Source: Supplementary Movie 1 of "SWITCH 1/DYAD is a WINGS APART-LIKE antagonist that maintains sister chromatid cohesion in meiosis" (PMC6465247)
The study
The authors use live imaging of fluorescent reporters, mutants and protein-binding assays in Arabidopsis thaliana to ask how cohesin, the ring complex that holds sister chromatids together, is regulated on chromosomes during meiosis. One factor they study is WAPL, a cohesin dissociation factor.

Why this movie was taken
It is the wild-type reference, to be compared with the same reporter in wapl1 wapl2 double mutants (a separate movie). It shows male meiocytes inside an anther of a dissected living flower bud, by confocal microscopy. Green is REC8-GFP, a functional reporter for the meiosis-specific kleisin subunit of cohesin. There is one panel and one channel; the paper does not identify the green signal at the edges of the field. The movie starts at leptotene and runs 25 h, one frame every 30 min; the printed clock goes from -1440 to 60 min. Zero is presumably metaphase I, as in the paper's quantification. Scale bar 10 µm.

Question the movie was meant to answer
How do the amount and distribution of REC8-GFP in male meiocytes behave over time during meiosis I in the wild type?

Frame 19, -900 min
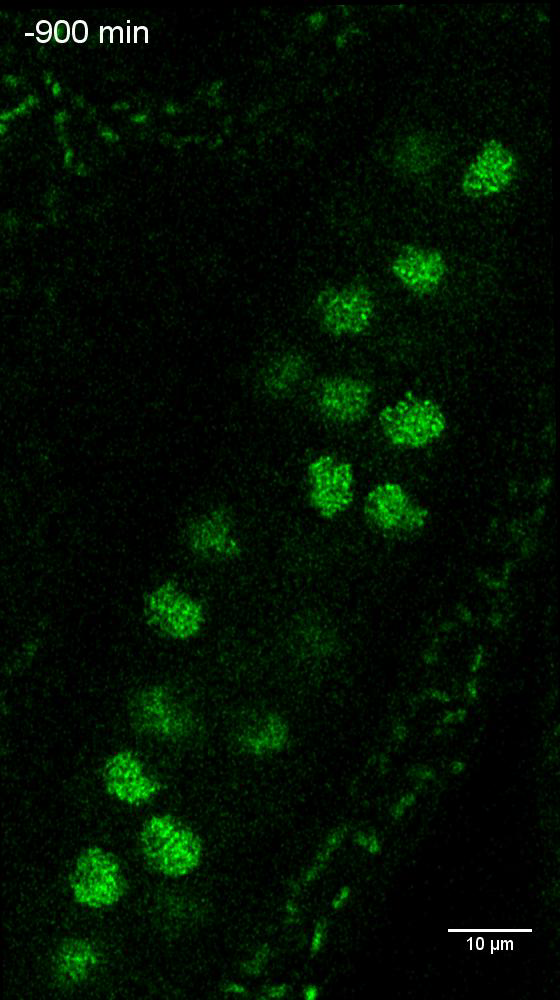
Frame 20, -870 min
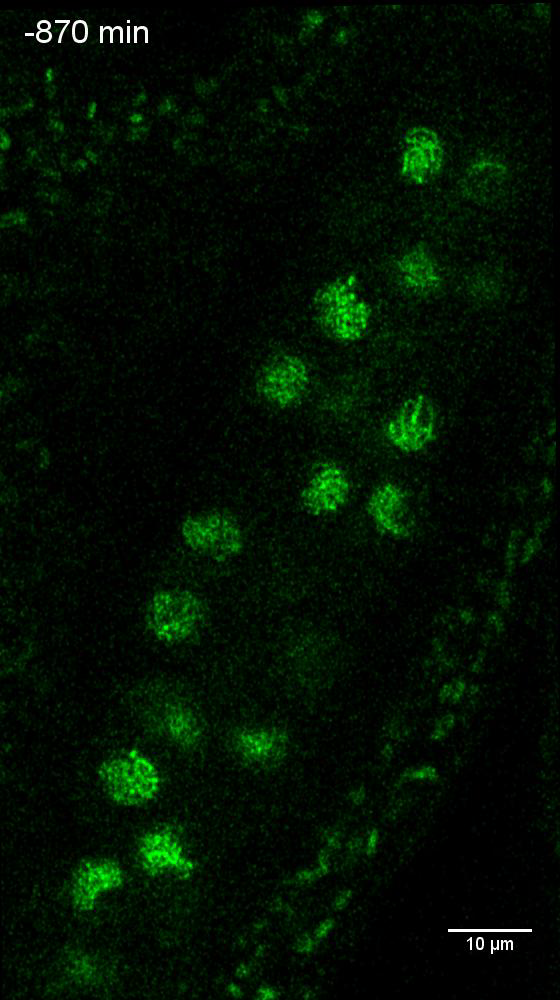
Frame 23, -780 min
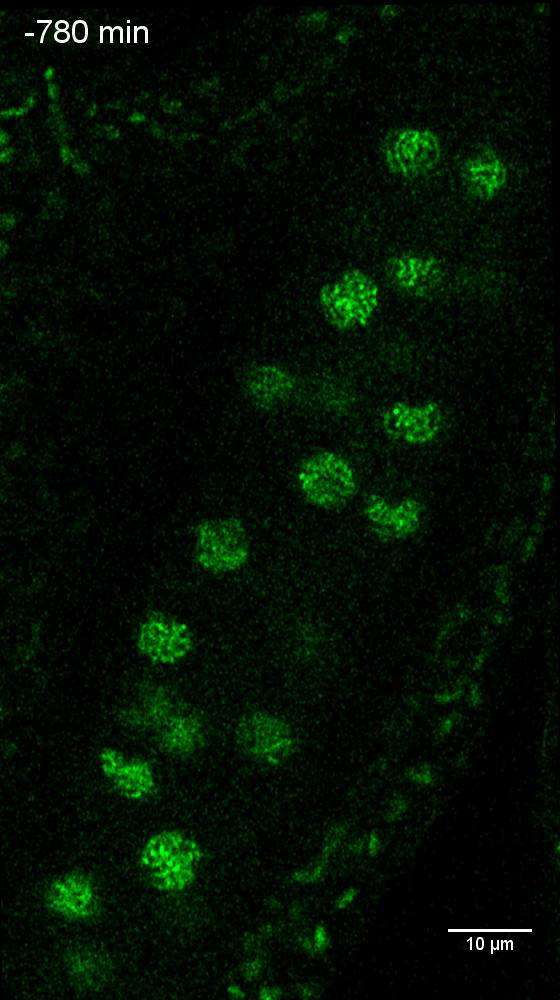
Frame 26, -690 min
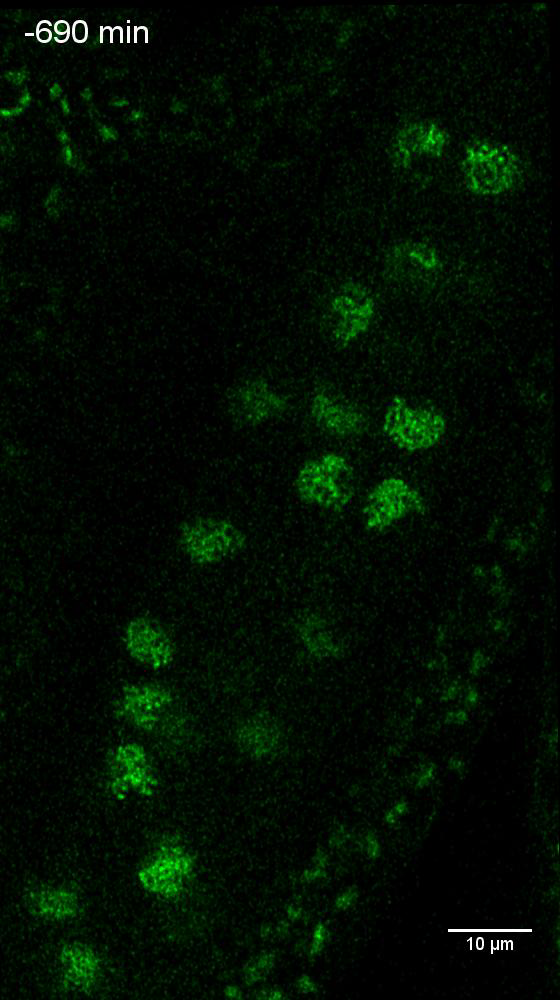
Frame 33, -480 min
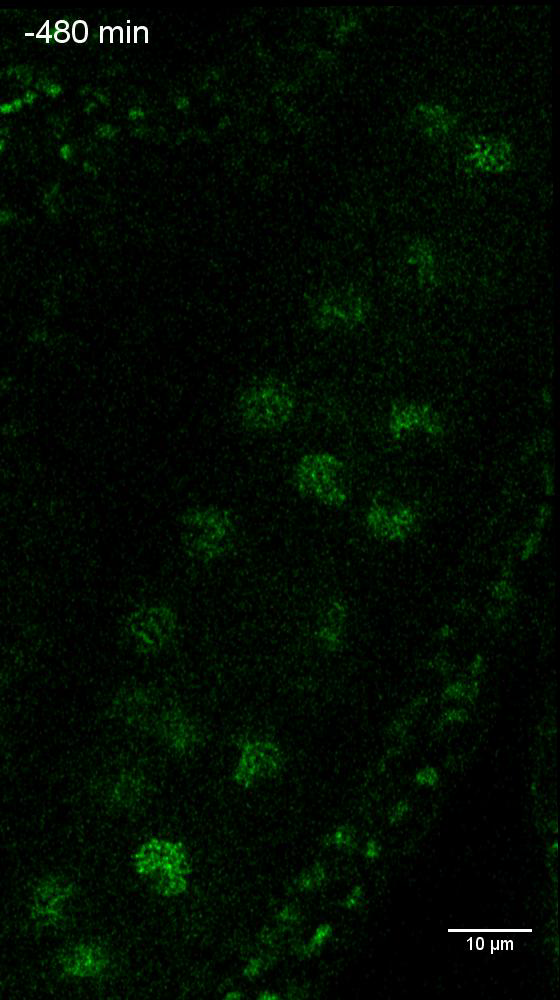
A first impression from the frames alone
REC8 starts to fall while its threads are still becoming clearer, many hours before the late-prophase release. Seen: from about -900 to -870 min the cohort dims while REC8 changes from a mesh into separated threads. Threads are sharpest from about -870 to -600 min, yet the earlier notes put the brightest nuclei at half of peak by -600 and a third by -480. Inference: axis shortening should concentrate REC8 and brighten each thread, so thread brightness may understate the loss. Fixed-cell work places the large release in diplotene and diakinesis. The early phase could be a separate WAPL-sensitive pool, the end of REC8 synthesis with normal turnover, loss of an unbound nuclear pool that makes threads look sharper, bleaching, or greater imaging depth.

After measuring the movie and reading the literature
Cohesin fades as its threads grow clearer
In two wild-type anthers of a flowering plant, the protein REC8, which helps hold sister chromosomes together, began to fade many hours before division while it was still resolving into clearer threads; the source paper already plots this early, gradual loss.

What cannot be tested here. These single-section, one-channel movies do not separate bound from free REC8, measure synthesis or record laser dose. Cause is therefore inferred.

What is seen. In the wild-type anther REC8-GFP peaks about 21 h before metaphase I and then drains: 87% of peak at -900 min, 48% at -540 and 8% at zero. A mesh resolves into threads between frames 18 and 28. Cohort texture peaks near -810 min, when a fifth of REC8 has gone. Nucleus by nucleus, texture peaked after amount in 18 of 19 wild-type nuclei across two movies, and fell proportionally less than amount in 18 of 19. But it truly held, at 95% or more, in only 3 of 19. So threads become clearer relative to the whole, while absolute texture rises only early in the loss.

The shape. Loss is about 2% of peak per hour until -900 min and 6-8% afterwards in the main movie, with a similar acceleration in the second wild type. A single exponential fits poorly; a bend near -920 min and a smooth sigmoid fit about equally. Acceleration is shown, separate pools are not.

Other movies. One wapl1 wapl2 movie stays near its peak until about -570 min and keeps 68%, yet its threads sharpen. In swi1 wapl1 wapl2 no obvious fade is seen by eye. Against a simple account, wapl1 wapl2 loses about a third, its rise is later, and SWI1-13A begins to fall earlier than wild type although it ends higher.

Why. Progressive, mostly WAPL-dependent removal in zygotene and pachytene remains the best reading, at about 75%; compaction and synapsis sharpening the remainder is inference. Constant bleaching fits neither the shape nor the mutant. Drift may contribute in the main movie, where peripheral signal falls about 30%, but not in the second wild type, where it is steady. Gaps dim faster than threads, in the mutant too, so an early unbound pool is neither shown nor excluded.

Is it new? No. Fig. 1c plots this decline hourly by stage with the mutant, Fig. 8b repeats it, and the text calls it progressive release. Fig. 5 adds stills of the swi1 lines. The nearest other paper describes REC8 threads thickening and then becoming fainter, with the same reporter. Fixed-cell work placed the large release later, in diplotene and diakinesis. What remains is a small quantified caution: clearer threads do not mean more cohesin.

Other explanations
1. Photobleaching as main cause (about 5%). Constant-rate bleaching predicts one exponential; it fits clearly worst in both wild types, signal first rises under scanning, and wapl1 wapl2 holds near peak for about 28 frames. Laser dose per movie unknown, so a contribution remains possible; authors' HTA1-RFP reference itself faded. 
2. Depth or instrument drift as main cause (about 3%). Against it: peripheral signal flat to rising in Movie 5 (80 to 89) while REC8 falls over 90%. For a part of it: peripheral signal falls about 30% (53 to 37) in the main movie, so the main-movie slope may be somewhat overstated. 
3. Synthesis ending plus turnover (about 10% as main cause, likely contributor). Not measured; retention without WAPL argues against it alone. 
4. Loss of an unbound nuclear pool first (about 15% as a substantial part). Gaps dim faster than bright parts (20th centile 122 to 89; 95th 196 to 171 from -1260 to -810), but gaps also dim faster in wapl1 wapl2 and blur would do this. Authors state REC8 is exclusively on chromosomes. 
5. Two phases or pools (about 15%). My earlier statement that there was no break was too strong: loss is slow until about -920 and about three times faster afterwards in both wild types. A two-line curve and a smooth sigmoid fit almost equally well, so acceleration is shown and distinct pools are not. The faster phase begins in the period the paper calls zygotene/pachytene, not diplotene.

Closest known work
Nearest: PMC6465247 (source, opened): same movie, same early decline by stage, same wapl comparison. Left over: only the quantified overlap of falling amount with rising thread texture. PMC6559805 (Prusicki 2019, passages opened): same reporter; diffuse signal forms threads that thicken (states 3-4), then becomes fainter at state 5, read as onset of prophase-pathway removal; landmarks A5-A6 separately linked to pachytene. Differs: categories, with dimming after thickening rather than overlapping. PMC4102442 (passages opened): fixed spreads put the large SYN1/REC8 release in diplotene and diakinesis, delayed in wapl. PMC6317811 (passages opened): yeast, about half of Rec8 leaves without cleavage at or after synaptonemal complex disassembly. PMC13214519 (passages opened): yeast stable and dynamic Rec8 pools. PMC4758955 (abstract only): C. elegans WAPL-1 acts through prophase, on COH-3/4 not REC-8.

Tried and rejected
First quantification script failed on a variable error and was rerun. Noise correction uses a factor that differs between movies (about 2.3 in wild types, 0.14 in Movies 2 and 6), so contrast is not compared between movies; uncorrected texture gives the same order. Using 3, 6 or 10 nuclei kept the order in both wild types. Per-nucleus tracking failed to give numbers in wapl1 wapl2 (1 track, tie) and gave 3 tracks in SWI1-13A. Fractional loss rates near the floor (up to 1.8 per h) were discarded as floor-sensitive. The legend's 15- versus 30-min interval was not used as a bleaching test because the clock advances 30 min per stored frame in Movies 5 and 6. My earlier 'no break' claim was withdrawn after a check. Movie 3 (swi1) was not opened; REC8 there forms no threads in Fig. 5a, so the thread part could not be tested.

